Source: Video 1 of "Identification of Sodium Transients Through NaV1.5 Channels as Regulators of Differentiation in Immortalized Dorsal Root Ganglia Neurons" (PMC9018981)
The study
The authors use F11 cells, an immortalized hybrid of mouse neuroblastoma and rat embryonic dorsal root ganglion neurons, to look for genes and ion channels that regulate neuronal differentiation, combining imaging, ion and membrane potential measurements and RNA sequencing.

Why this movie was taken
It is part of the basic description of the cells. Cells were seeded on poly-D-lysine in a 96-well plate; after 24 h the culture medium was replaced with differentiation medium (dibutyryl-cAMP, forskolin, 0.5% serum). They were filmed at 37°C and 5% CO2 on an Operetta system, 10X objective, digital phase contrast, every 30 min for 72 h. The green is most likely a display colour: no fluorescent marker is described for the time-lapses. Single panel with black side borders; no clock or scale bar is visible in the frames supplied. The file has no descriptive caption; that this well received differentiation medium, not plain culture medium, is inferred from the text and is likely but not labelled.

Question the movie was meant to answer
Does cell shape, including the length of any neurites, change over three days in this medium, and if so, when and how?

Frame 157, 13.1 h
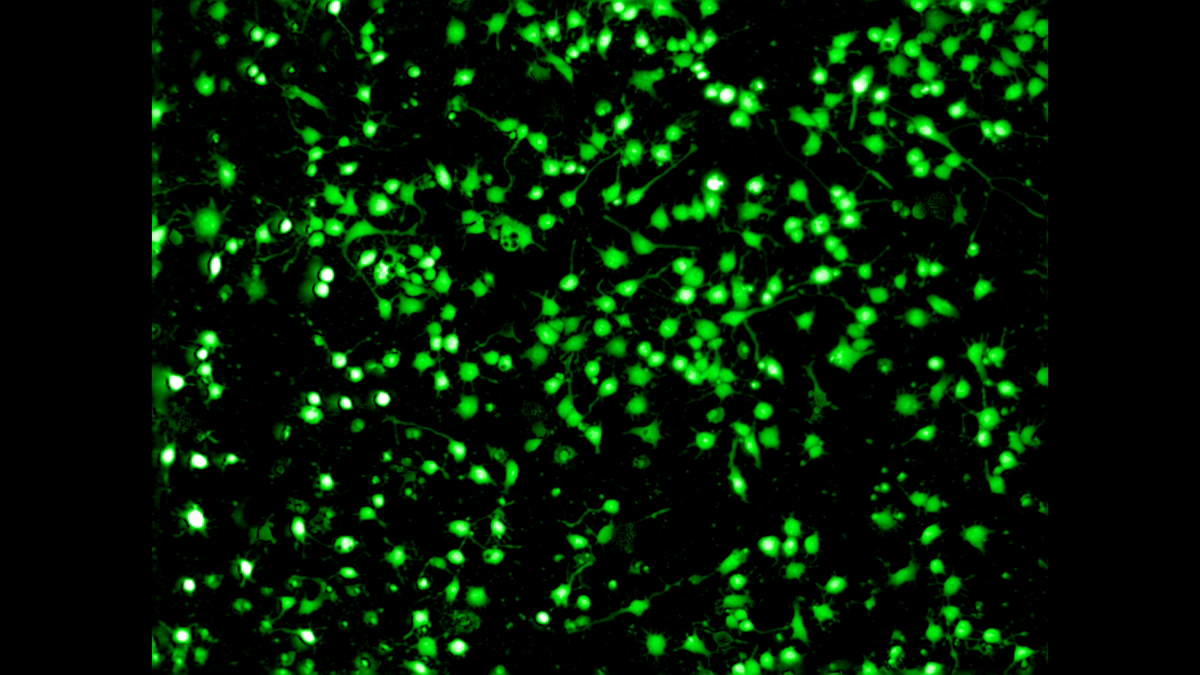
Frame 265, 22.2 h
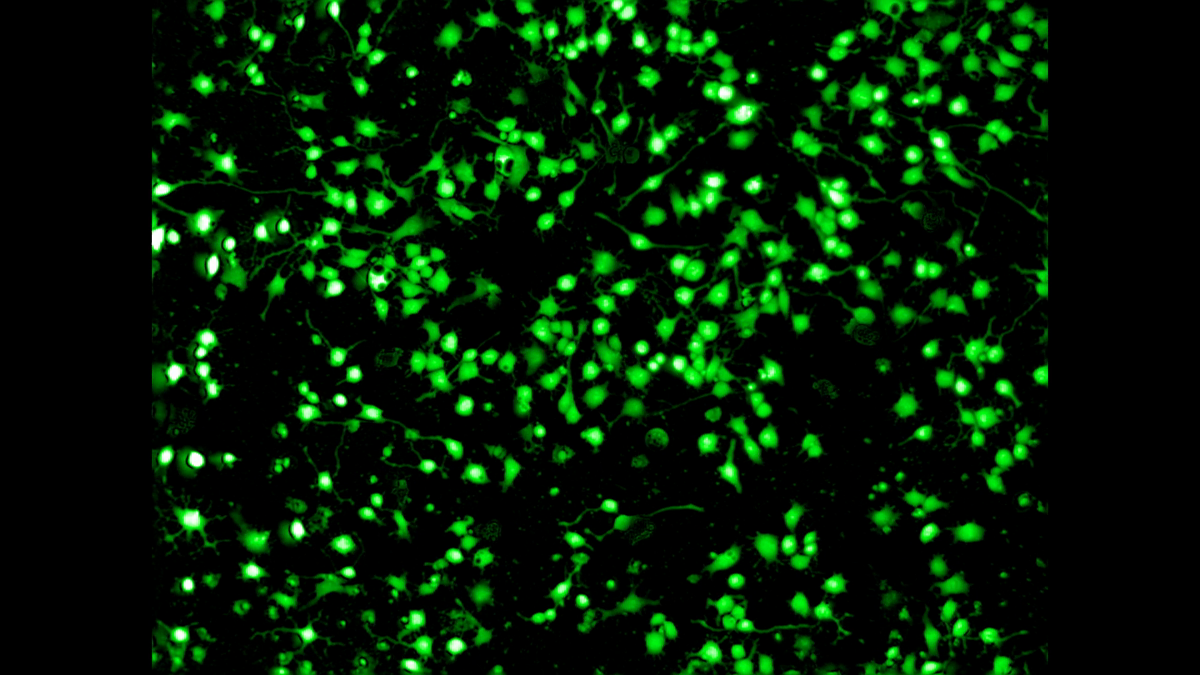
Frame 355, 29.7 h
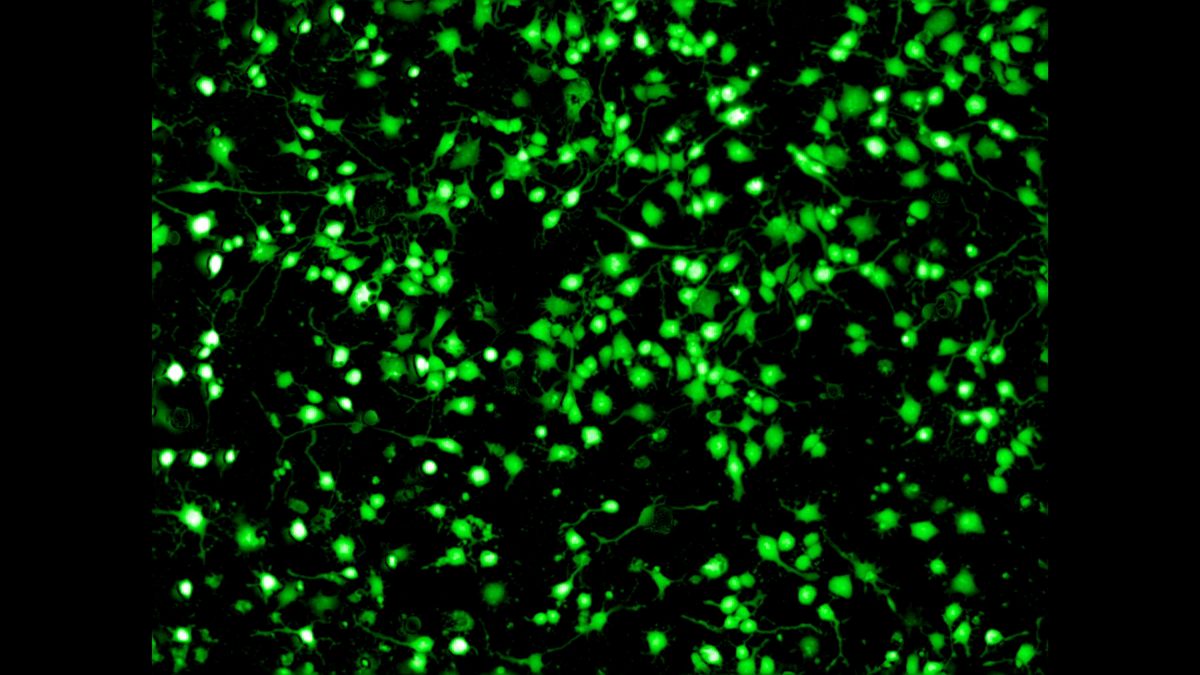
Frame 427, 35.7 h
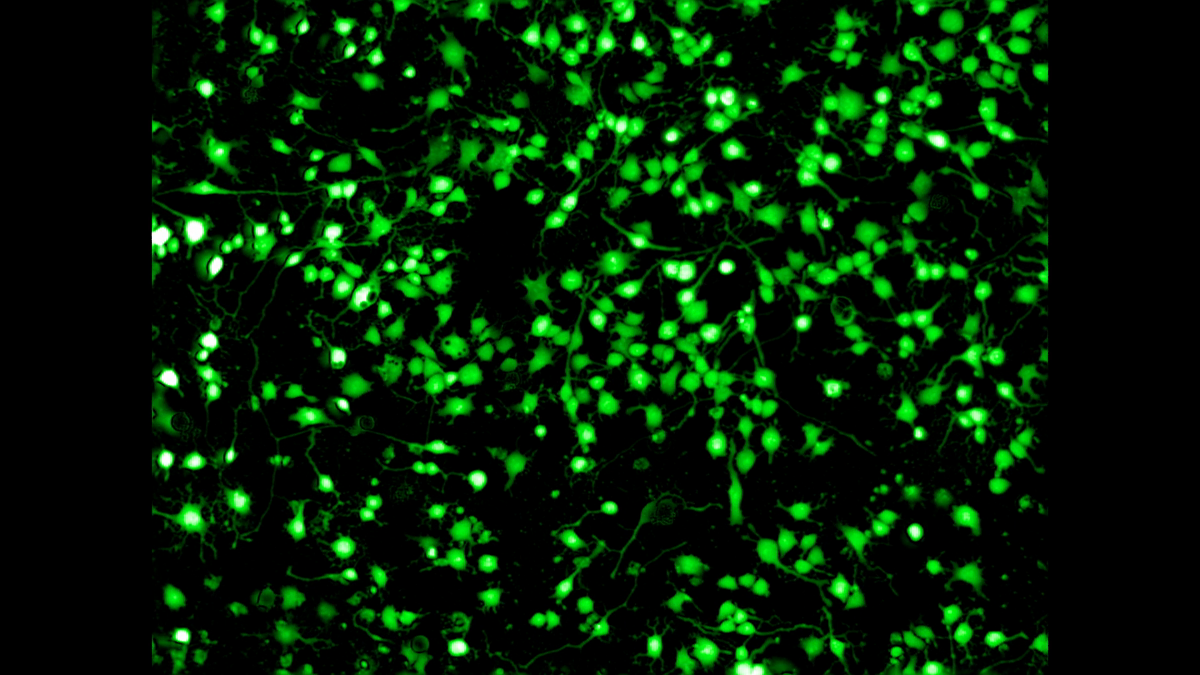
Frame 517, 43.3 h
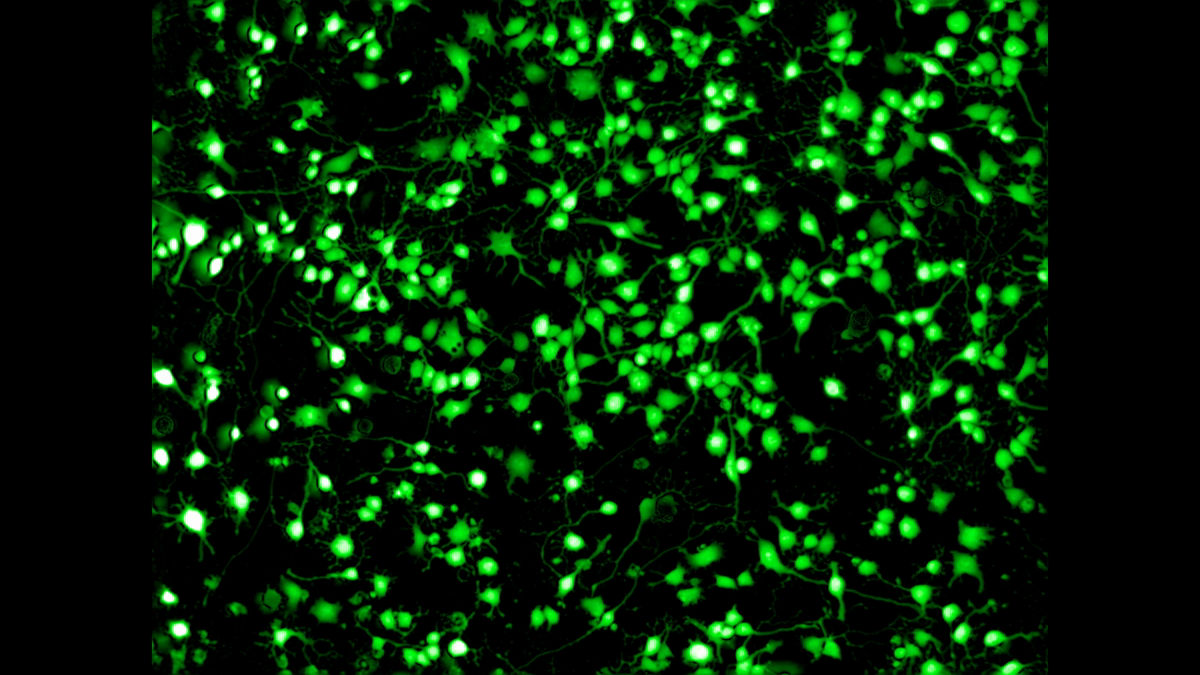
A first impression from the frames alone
One cell traced from multipolar, to a lacy profile for about 15 h, to a thick cell, to an abrupt three-lobed end. Seen: a cell with several arms at 12-14 h looks lacy by 16.4 h, stays so to about 31 h, and is a thick, fringed cell by 32.9 h in nearly the same place. It is diamond-shaped near 43 h, alternates between bright and smooth-faint with little change of outline at 53-63 h, and shows three lobes at 72 h. Inference: this is one living cell, the same one the notes call a third round cell. The smooth-faint state could be phase reconstruction failing or wrapping over a body that is too thick, so the flicker may mark a thickness threshold. The final lobing could be delayed multipolar mitosis, mitotic slippage or death. Linking these stages shows how far a cell scored as a remnant at 20 h can recover.

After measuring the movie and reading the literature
One cell fades and returns in phase image
One nerve-like cell that looked like debris for about 16 hours became a thick cell again in the same place, and later dimmed six times and brightened again with roughly the same outline five times, which points to a failing computed image more than to a dying cell, although neither the raw images nor a death stain exist to prove it.

Three tests that would settle the case cannot be run: raw defocused planes for the cause of the fading, a death dye for viability, and later frames for the ending. What follows is one tracked cell plus a small audit of its neighbours.

The observation holds. One nearly stationary cell can be followed at every 30-min time point from 12 h to 70.5 h. It never jumps more than 7 px, and an arm at its upper left persists across the change from lacy to bright. Its origin before 12 h is unclear. The first account needs two corrections: the lacy look came and went at 13-15.5 h before lasting to 32 h, and the later flicker runs from 44.5 to 71 h.

There were six late drops. Five returned as the same body; the sixth ended lobed. In the best two dips the signal fell about 80% and came back with the area nearly constant. A cell should not lose and regain that much dry mass in an hour, so I infer that the computed image fails over it. A wider outline test was weaker: overlap was 0.61-0.88 in 12 late transitions, against 0.60-0.93 in five controls, and as low as 0.43 in early ones. The outline is roughly kept.

I audited 24 of 72 other automated drop sites. Eight are smooth drops of one body, one of them this cell's own early drop. Five directly precede a visible division, so a faint body can be alive. Four turn into granular lacy balls that look like dying cells, four are a vacuolated moving cell, and three are unclear. Of the seven other smooth drops, two regained brightness within two hours. A lacy or faint look therefore has several causes, and neither death nor artefact should be assumed from it.

Drops are commoner in the brightest tenth of cells (34/2901 against 50/23425 steps). That fits optical thickness, but rounding before division or death makes cells bright too. This cell's own drops do not follow its brightest moments (p=0.91). A thickness threshold is not shown.

The 15.5-32 h stage may be the same failure over a changing cell, or a real reversible state. The ending is one time point: the granular patch before it resembles the probable deaths, so blebbing is now favoured over abnormal division, without certainty.

The source paper reports only neurite length; its Fig S1 images could not be displayed. Reconstruction failure over thick cells is known in another phase method (PMC11723210). What may be new is the on/off behaviour in one tracked cell, a modest caution for label-free scoring.

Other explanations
1. Death with another cell arriving: about 3%. Against: no replacement in any step, persistent arm.
2. A real, reversible collapse, swelling or near-death state in the lacy stage: about 35% for that stage, about 10% for the later flicker. For: texture and outline change over hours; two early transitions overlap only 0.43 and 0.54, and granular balls elsewhere look like death. Against: the look switches on and off in 30 min at its start. No death dye.
3. Global focus, drift or compression: about 3%. Against: stable neighbours and clean 6-frame holds. Local focus at this cell's height is not excluded.
4. Ending, untested beyond one time point. (a) Blebbing or death: about 55%. For: the enlarged granular patch at 71.0 h resembles the 4 of 24 audited lasting granular balls, one of which (x 277, y 145) then shows small bright bodies. (b) Abnormal, possibly multipolar division or slippage: about 30%. For: 5 of 24 audited sites divide straight after a faint stage, and the cell was round from about 61 h. Against: those give two daughters, mostly from a smooth faint body; this one was round for about 9 h and gave unequal pieces. (c) Overlap with a neighbour or visitor: about 15%; the large wandering cell was still far to the right at 69 h.

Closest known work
Nearest opened: PMC11723210 (passages read), lens-free phase imaging. Same: optically thick (large-phase) cells defeat conventional phase reconstruction, leaving black spots and unrecovered regions. Differs: other instrument and algorithm; no cell seen dropping out and returning in a time-lapse in the passages read. Left as new, if the cause is confirmed: that on/off behaviour in one tracked cell in Operetta digital phase contrast.
Others with passages read: PMC5550517 (low-frequency artefacts and weak-object limits); PMC12685513 (time-series digital phase contrast, dropout not mentioned); PMC6599268 (calls quantitative phase imaging artefact-free; a different technique, so no contradiction is claimed); PMC6721694 (mitotic slippage and multipolar division in heated cancer cells); PMC6838936 (brightfield fate tracking); PMC13153280 (F11 follow-up, nothing on this).
Abstract or opening only: PMC6170572 and PMC5655817 (anastasis), PMC6825413 (F-11 cells).

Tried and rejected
- Duplicate frames, drift and global focus: rejected.
- Faint state as a simple high-pass of the bright state: no clear gain, raw correlation 0.61-0.90 against 0.62-0.90.
- Fixed thickness threshold within the cell: not supported, p=0.91.
- Automated drop counts as counts of artefacts: rejected after the audit. Only 8 of 24 sites are smooth drops of one body; the rest are divisions, probable deaths, a moving cell or unclear.
- My earlier reading that division and blebbing were equally likely endings: changed toward blebbing after the audit.
- Trackers: a check lost the cell after 59 h, a check stuck to a fixed disk; a check repaired this to 70.5 h. A check found no outline at 71.0 h. A check returned nothing.
- The split detector gave 93 hits, many not divisions; its one three-way hit was not inspected.

